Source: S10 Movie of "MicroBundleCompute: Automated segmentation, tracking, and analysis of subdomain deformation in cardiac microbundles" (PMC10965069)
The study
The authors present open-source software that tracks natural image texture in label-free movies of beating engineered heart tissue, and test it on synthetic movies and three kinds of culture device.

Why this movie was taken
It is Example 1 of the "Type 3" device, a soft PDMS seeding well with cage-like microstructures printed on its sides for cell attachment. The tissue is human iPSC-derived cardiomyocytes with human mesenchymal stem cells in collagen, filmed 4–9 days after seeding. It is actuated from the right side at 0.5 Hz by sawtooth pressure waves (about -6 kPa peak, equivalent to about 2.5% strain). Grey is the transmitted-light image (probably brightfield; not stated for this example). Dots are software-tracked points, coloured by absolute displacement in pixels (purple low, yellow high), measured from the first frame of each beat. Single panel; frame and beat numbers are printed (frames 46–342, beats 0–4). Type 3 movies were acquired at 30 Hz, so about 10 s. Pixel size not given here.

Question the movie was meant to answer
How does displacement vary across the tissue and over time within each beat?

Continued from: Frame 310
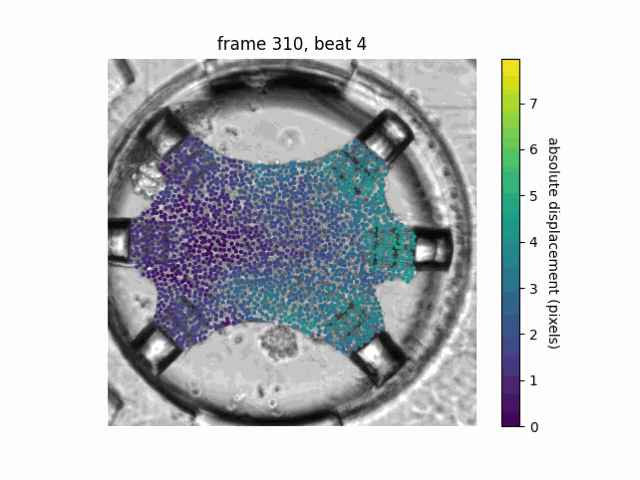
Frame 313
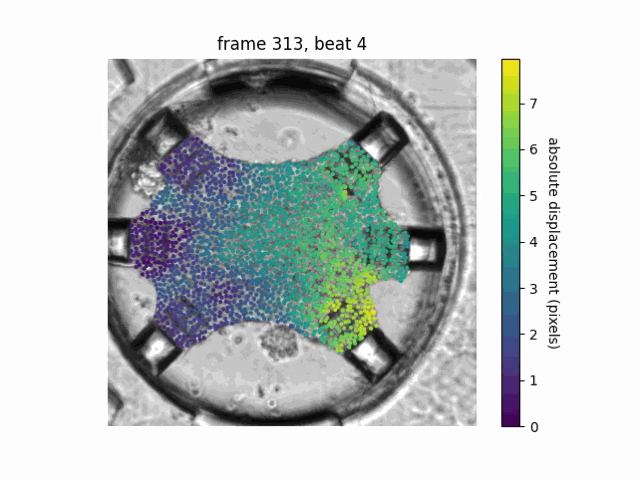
The sheet recoils onto a twitch already in progress, so its stored stretch is released while the cardiomyocytes are still shortened. The actuated wall lets go 60 frames after the last release: in one frame the middle lobe falls from about 4 pixels to 1, then moves inward past its reference to about 3.5 and then 4.5–5. The most mobile diagonal lobe reaches about 7 and tissue inward of the middle lobe about 5.5, closely repeating frame 253. This repeatability suggests that the wall's return, the cages, collagen and PDMS mainly set the end of the recoil. The opposite diagonal lobes hold near 1.5 while their middle neighbour, pulled back by the recoil, stays near 0.7–1.

The more mobile free edge drops from 3 or more to about 1 before rising again. It had been displaced mainly toward the actuator as well as bulging outward, so recoil carries it back past its reference along that line while the bulge persists.

Release came about eight frames after this twitch began, against six, four, two and none in the earlier cycles. The wall and the muscle therefore keep separate time.

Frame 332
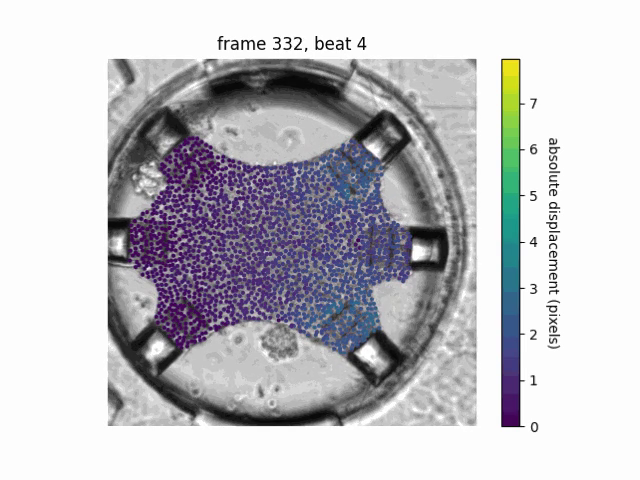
The muscle relaxes and the sheet is stretched again, closing another twitch in the same order as before. For 0.1 s displacement only eases. Over the next few tenths of a second, mid-sheet falls from nearly 4 pixels to about 2 and the opposite diagonal lobes, faster, from about 1.5 to below 0.5, as their cages spring outward and the free edges sink back. The excess movement inward of the middle actuated lobe fades with them, as cross-bridge detachment across the sheet would produce. Mid-sheet then slows to about 0.1 pixels per frame, and a smooth gradient from the actuated side remains.

The opposite lobes have lost half their shift about 5 frames after release, two sooner than last cycle, while mid-sheet reaches 2 no sooner than before. Mid-sheet is moved by the ramp as well as the muscle, so the lobes the actuator hardly touches are the better clock. By that clock relaxation, like onset, has recurred every 58 frames for five twitches, a period of about 1.93 s against the actuator's 2 s.

Work on mechanically driven cardiomyocytes describes spontaneous, entrained and bursting regimes (PMC5797104). This sheet behaves as spontaneous here, with no sign that stretch is pulling it into step, though five cycles are few.

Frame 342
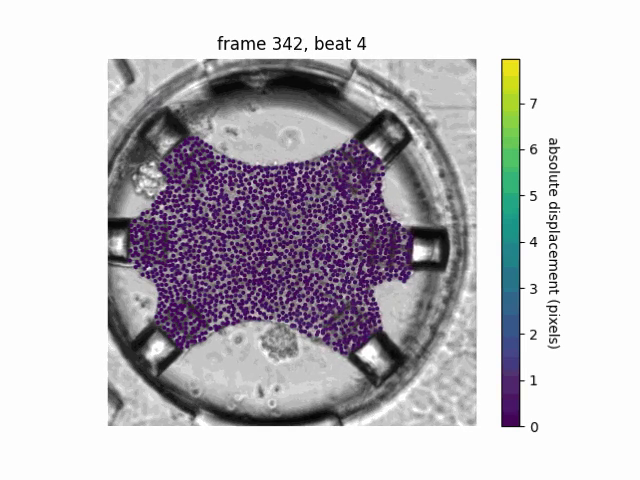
The sheet finishes its return to where beat 4 began, carried by the rising ramp with no visible sign of a new twitch. Over 0.33 s, the actuated diagonal lobes fall from about 2–2.5 pixels to near 0.5, the middle lobe from nearly 2 and mid-sheet from above 1, while the opposite lobes hardly move. All regions converge smoothly, with no quiet zone, edge bulge or sudden change in pace, so the cardiomyocytes are probably relaxed and titin, collagen and PDMS are sharing the load. That is expected: at the 58-frame rhythm, the next twitch is still about 19 frames away.

The beat label has not changed, so near-zero here is a real return rather than a reset: cells and collagen show little creep or slip at the cages over this cycle. It is still not rest, because the sheet is partway up its stretch.

Across cycles, the actuator sets the large movement, greatest near its side, and a separate, slightly faster twitch draws all six anchors inward and makes the free edges bulge. Calcium signals or an unactuated recording would test whether that rhythm is truly the sheet's own.

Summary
Cardiomyocytes, stromal cells and collagen form a thin muscle sheet held between six cages, one side of which is pulled by the pressure-driven wall. From frame 46 to 342 (about 10 s), the actuator imposed repeated slow stretch and fast release, with releases beginning near frames 71, 131, 191, 251 and 311, 2 s apart. During each ramp, cells and matrix shared the stretch in a smooth gradient. During release, the sheet recoiled within a few frames, probably helped by elastic tension in titin, collagen and PDMS.

A separate muscle twitch runs alongside this loading. It begins near frames 71, 129, 187, 245 and 303, every 58 frames or about 1.93 s, and lasts about 0.5 s. Each time, the opposite lobes and cages are drawn toward the centre, mid-sheet is pulled away from the actuator and the free edges bulge outward. The twitch starts with release in beat 0 and leads it by about 8 frames in beat 4. By frame 342 the sheet was back within about 0.5 pixels of its beat 4 start, with little visible creep or slip. Each beat's reference lies partway up the ramp, so zero displacement does not mean rest.

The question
The movie answers this clearly. During stretch, displacement declines smoothly across the tissue: at frame 128, about 5–5.5 pixels at the middle actuated lobe, 2.5 in mid-sheet and below 0.5 at the opposite lobes. Within a beat it rises from zero, dips as tissue passes back through its reference on release, peaks on the inward side and returns toward zero (frames 133–154, 253–270, 313–342). The largest values, about 7 pixels, are in one diagonal actuated lobe just after release (frames 193, 253, 313). The opposite lobes follow the muscle instead, rising to about 1–1.5 only during the twitch. Absolute displacement hides direction, but the tissue's and cages' own movement shows it, and the different timing of wall and twitch separates stretch from contraction.

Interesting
First, the twitch keeps its own time: 58 frames between onsets and between relaxations, against 60 for the wall, with no slowing of the drift. The sheet is probably beating spontaneously rather than following stretch. Work on mechanically driven cardiomyocytes describes both spontaneous and entrained regimes (PMC5797104). I am confident of a twitch and moderately confident that it is not entrained, because only five cycles are seen. Calcium imaging during changed actuation rates, and with contraction blocked by blebbistatin, would test both.

Second, after release the opposite diagonal lobes stay displaced about 1.5 pixels while their middle neighbour stays near 0.7–1 (frames 193, 253, 313). Direction offers an explanation: the diagonal lobes are pulled mainly across the line of actuation, whereas on the middle lobe recoil opposes the active pull. Uneven cell alignment or thickness could add to it. Repeating the release when no twitch is present would separate these.

Third, the free edges move outward, not inward, as the muscle shortens (frames 190, 250, 310). The curved margins may straighten as the cages are drawn together, or the sheet may widen as it shortens along its length. Sarcomere and collagen staining along the edges would help decide; confidence in the movement is high, in its cause low.

